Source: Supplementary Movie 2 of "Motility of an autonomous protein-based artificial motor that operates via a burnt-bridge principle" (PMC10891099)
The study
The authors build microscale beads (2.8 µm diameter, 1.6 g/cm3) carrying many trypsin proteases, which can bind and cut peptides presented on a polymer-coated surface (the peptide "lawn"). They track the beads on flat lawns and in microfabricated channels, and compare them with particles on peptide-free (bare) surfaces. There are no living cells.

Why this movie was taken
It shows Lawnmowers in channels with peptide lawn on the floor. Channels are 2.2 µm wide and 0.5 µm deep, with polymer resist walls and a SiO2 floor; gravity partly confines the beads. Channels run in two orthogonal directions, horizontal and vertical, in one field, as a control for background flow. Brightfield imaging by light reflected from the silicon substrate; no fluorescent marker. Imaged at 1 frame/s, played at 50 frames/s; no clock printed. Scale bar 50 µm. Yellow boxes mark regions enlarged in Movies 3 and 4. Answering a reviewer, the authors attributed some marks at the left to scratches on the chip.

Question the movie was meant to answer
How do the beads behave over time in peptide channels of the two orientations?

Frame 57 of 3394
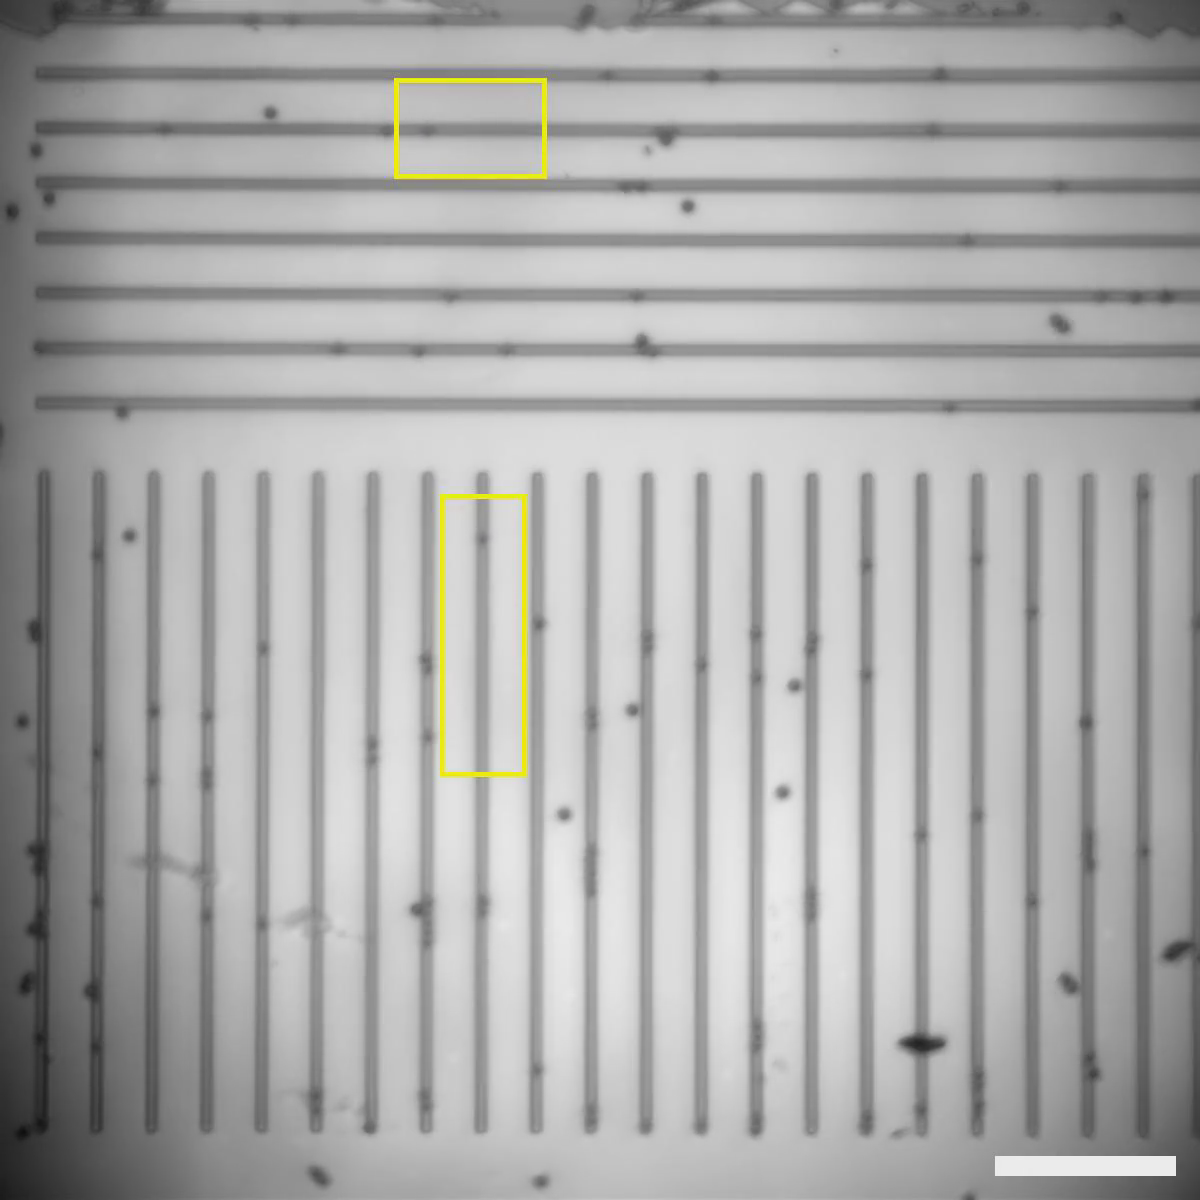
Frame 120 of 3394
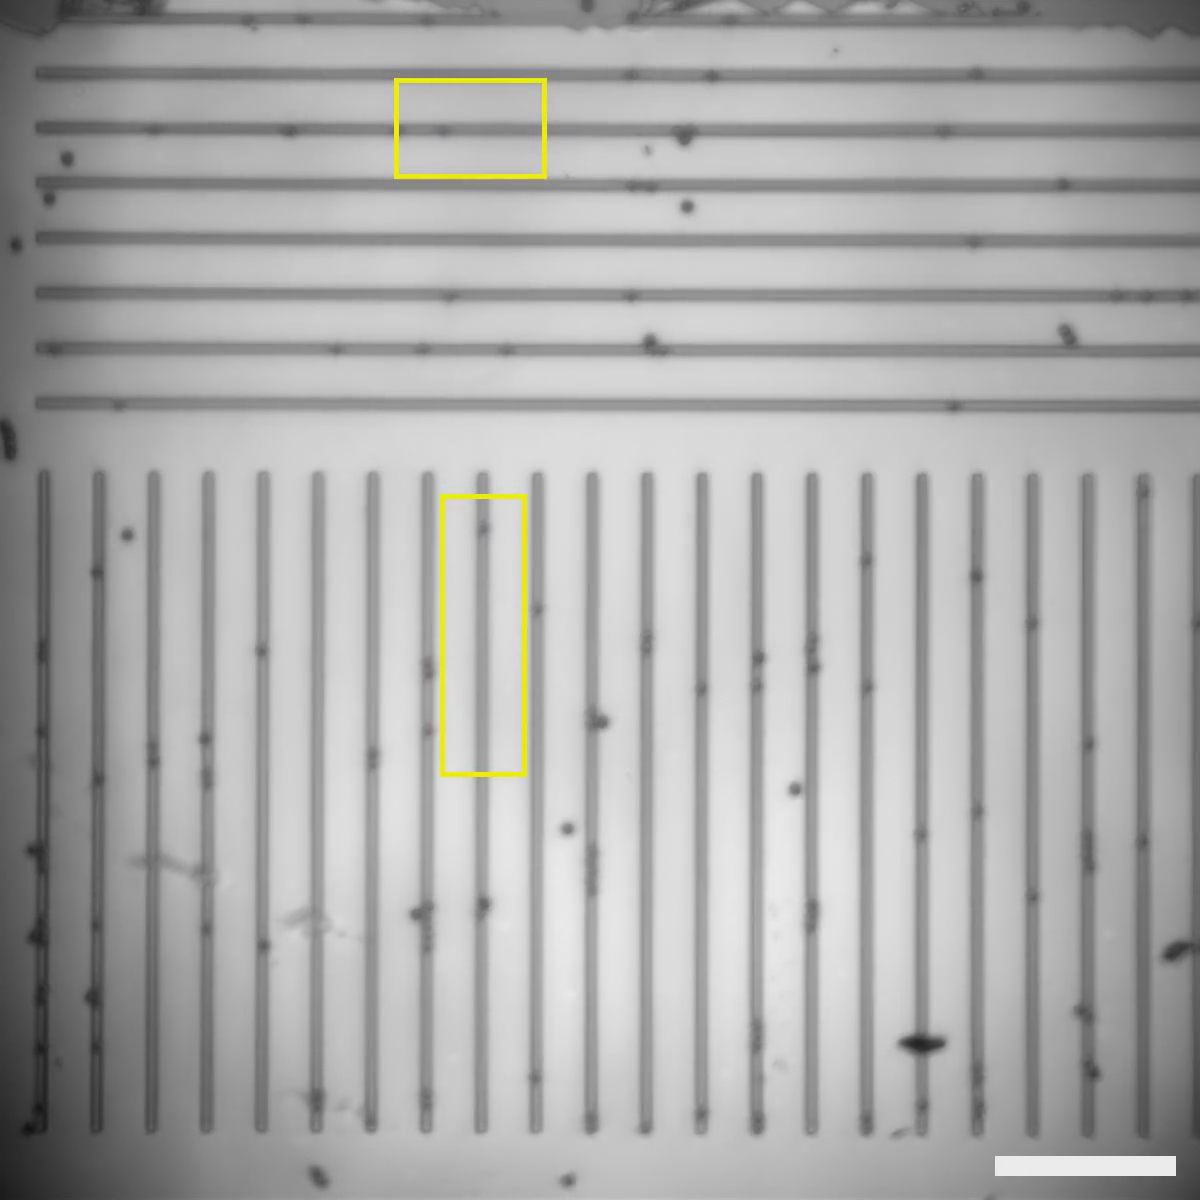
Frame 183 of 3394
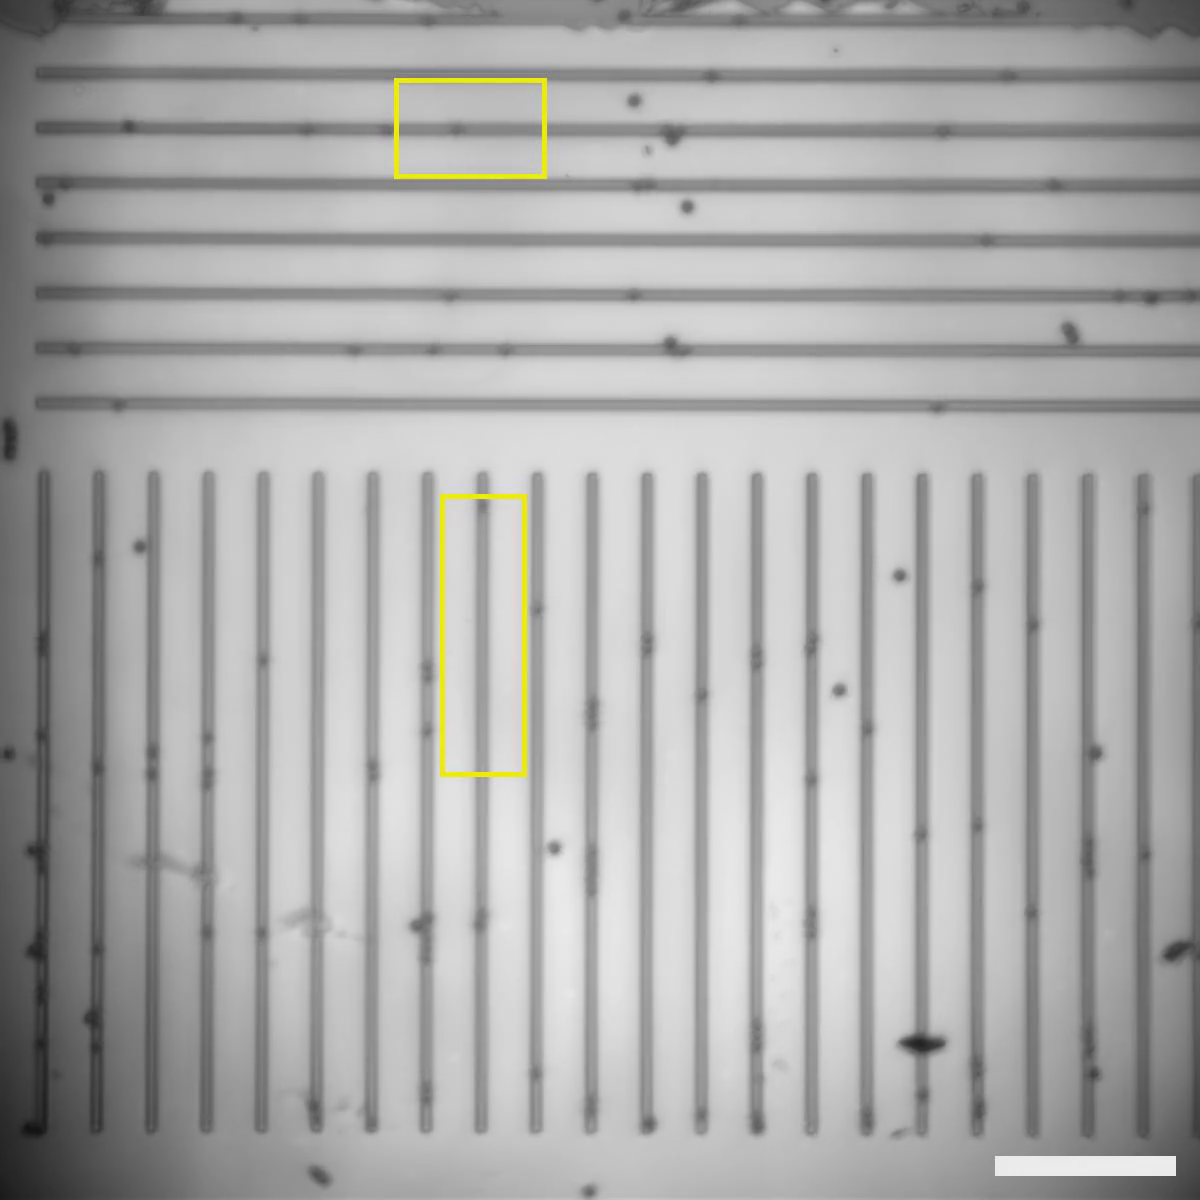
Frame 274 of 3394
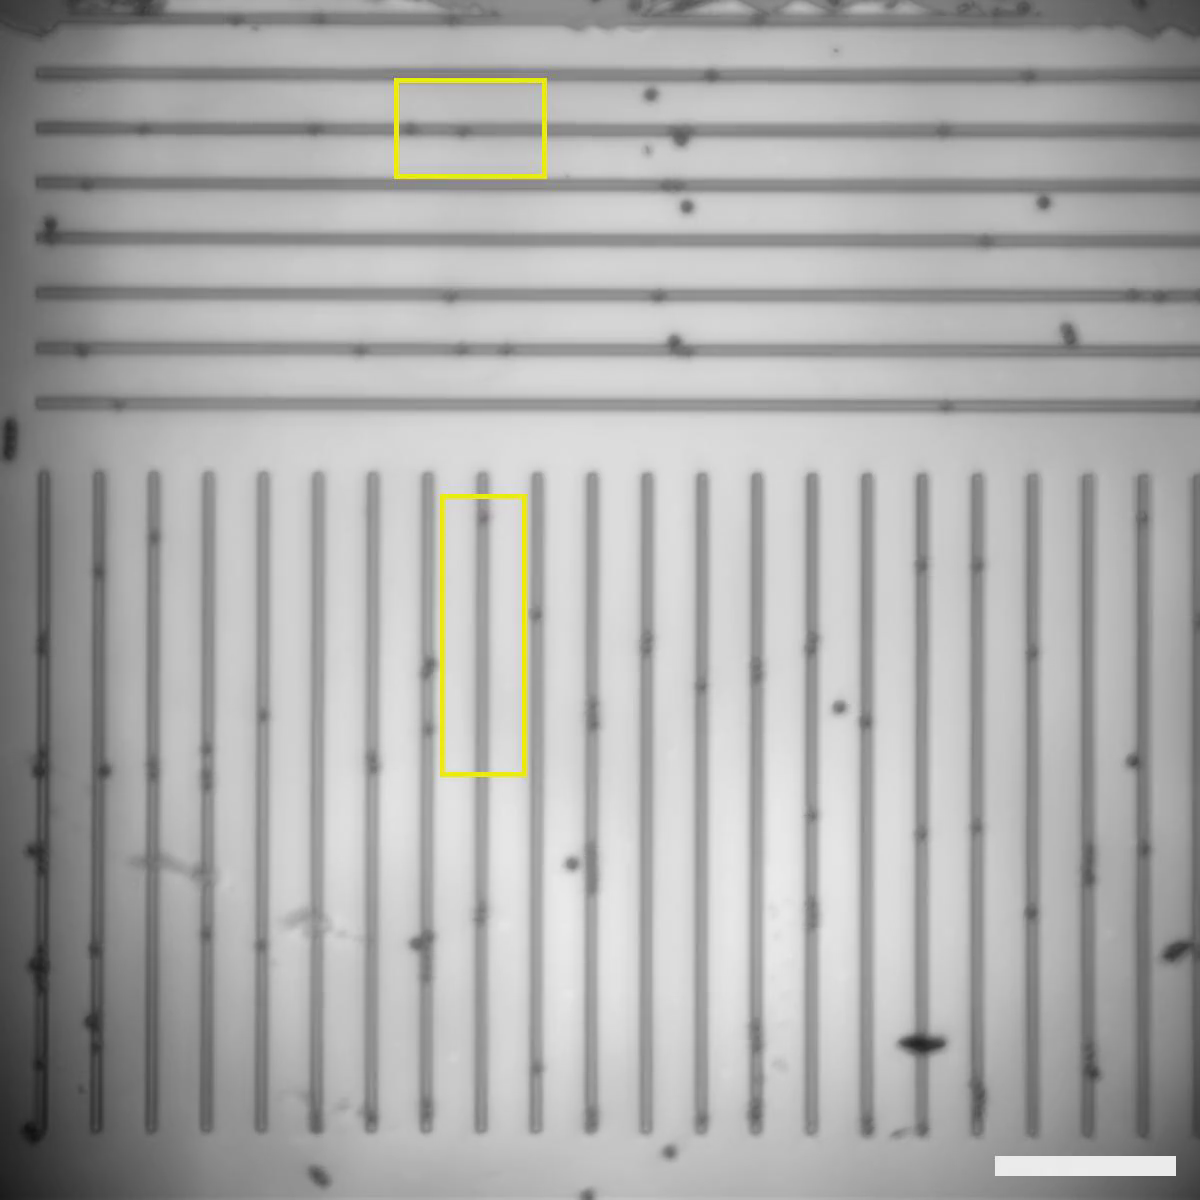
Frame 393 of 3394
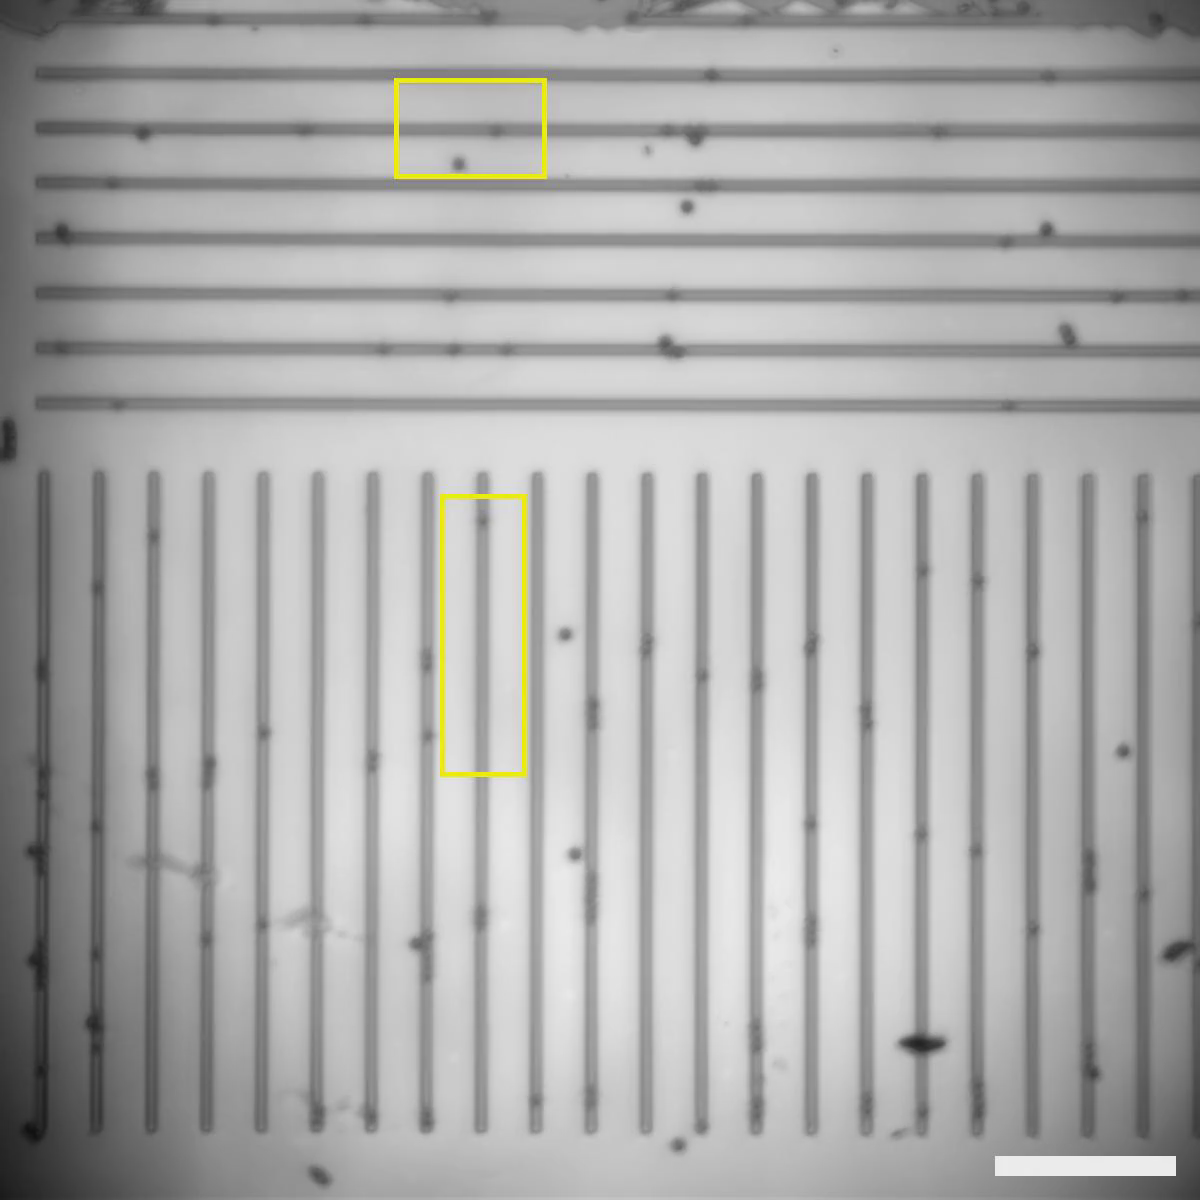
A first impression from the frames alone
Two vertical tracks run out of phase with the shared drift: no descent when it is strong, long descent when it fades. The close-ups show the boxed bead with almost no net descent from about frame 57 to 969, when the reported early downward drift would predict tens of micrometres if sustained. It then descends roughly 40–45 µm by frame 2017. The two-bead cluster first stays fixed, climbs roughly 13 µm by about frame 1259, and then descends roughly 45 µm by the end, while measured drift had become very small. Diffusion could supply part of either track, but both are awkward for one fading push. Locally different flow, changing lawn contact or directed stepping remain possible.

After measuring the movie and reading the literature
Out-of-phase bead tracks fit drift plus diffusion
Two bead tracks (one single bead, one joined pair) in peptide-lined channels do move at odd times compared with the fading background drift, but once that drift is subtracted neither of the two stands out from ordinary Brownian wandering with sticking pauses when all measured tracks are compared, although a weak motor-driven run could still hide there.

What cannot be tested comes first: the movie has no readout of peptide cleavage, no independent peptide-channel movie is supplied, and my scan misses about half of directed runs at 0.03 µm per frame. So I can say whether the tracks need more than drift and diffusion, not that motor action is absent.

The first reader's description holds for 2 of 2 tracks. The boxed bead shows no net descent to frame 969, then drops 44 µm by about 2000. The doublet sits nearly still, climbs 12-13 µm to frame 1261 and falls 45 µm. The chip is fixed and Movie 3 shows the same boxed track. Missed: the boxed bead freezes at frames 1999-2635, and the doublet forms from two beads by frame 61.

The fading push is real. It appears in vertical and horizontal channels and in beads on the resist, off the lawn, which points to fluid or gravity. The authors suggest residual loading flow and correct with one average, which they say fits imperfectly.

After drift subtraction the boxed bead gives z -1.3 early and +2.5 late, the doublet -1.8 and +2.0. Over all windows the boxed bead is the most extreme track (z 3.55), but equal diffusing tracks usually produce 3.74. In a cleaner set of 24 tracks the family-wise p is 0.69 for the boxed bead and 0.93 for the doublet; 1 of 24 passes its own 5% threshold, as chance predicts. Bare beads make excursions of up to 36.5 µm in about 1000 frames.

Against this: single-track p for the boxed bead is 0.06, and the two targets are the only 2 of 17 tracks with the stay-then-fall residual, p 0.03 in that direction, 0.10 for either sign, 0.20 with a looser cut. The boxed run has motor-like speed, about 0.04 µm/s if frames are 2 s apart. Local flow is poorly constrained.

Part of the doublet's stall is immobility: diffusion is 15-20 times lower at frames 61-427. Frozen windows are 19.9% in peptide vertical channels and 0.1% in bare ones, as the paper reports, and a replicate shows long freezes. That these are bonds is inferred.

By-product: Movie 2 frames are most likely 2 s apart, since Movie 4 aligns only at half its frame number.

Verdict: real tracks, one already displayed by the authors, not shown to need more than a fading drift, diffusion and pauses. Low interest.

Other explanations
1. Directed enzymatic run in the boxed bead, frames 1093-1483: about 20%, 1 of 2 tracks. For: +28.1 µm residual, z 3.1 in a hand-picked window; about 0.077 µm/frame raw, about 0.04 µm/s at 2 s/frame, near the paper's LM average speed of 36 nm/s for one trajectory. Against: family-wise p 0.69-0.72. Not excluded: the scan catches an injected 167-step run 96% of the time at 0.06 µm/frame, 72% at 0.04, 47% at 0.03, 21% at 0.02. Cleavage itself is invisible here.
2. Locally different flow: about 10%. Beads within 70 µm moved +17 ± 10 µm at 1261-3385, lowering the cluster excess to about 1.6 SD (inference). Against: +13 ± 6 µm at 499-1261 while the cluster climbed; for the boxed bead +13 ± 9 while it stayed and +7 ± 10 while it fell, from only 2-9 track segments. Residuals of neighbours do not correlate (0.06 within 25 µm, -0.12 at 25-50 µm).
3. Changing lawn contact alone: supported for 2 pauses (cluster 61-430, boxed 1999-2635), 1 per track. It does not explain the cluster's climb or the boxed bead's early period (D 0.07-0.11 per frame).
4. Stage drift, focus or bead swap: rejected for the boxed bead (Movie 3 agrees); for the cluster, stage shift is 0.05 px or less and images show the pair throughout.

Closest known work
Nearest, opened: PMC10891099 (source). Same beads, same boxed track, immotile-to-motile switching and background flow. Left over: the drift fades with time, the two tracks pass a drift-plus-diffusion test, the doublet's slow early phase.
PMC11823613 (passages opened): DNA motors toggle between Brownian, stalled and active motion; a small tilt (>0.2 degrees) can bias the Brownian motion of all particles. Same states and same confound, different chemistry.
PMC13056362 (passages opened): aTrack, likelihood-ratio test of directed against Brownian tracks with multiple-testing correction. Same logic, other systems.
PMC9228586 (not opened, seen in search): efficiency model of burnt-bridge ratchets.

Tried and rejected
Local drift field (70 µm): reproduces neither boxed phase nor the cluster's climb, but too few beads to decide. Residual correlation between neighbours: none positive beyond 0.06. Scan over windows with simulated null: not significant family-wise, full and clean sets. Population superdiffusion: none beyond the bare control. Early-late pattern count: 2 of 17, p 0.03-0.20 depending on cut. Cannot be run: 1-s kurtosis (only every sixth frame), an independent peptide-channel movie, a peptide cleavage readout. First bare-channel script failed and was rerun (24). Peak linking splits doublets, so the two targets were retracked by centroid (15).

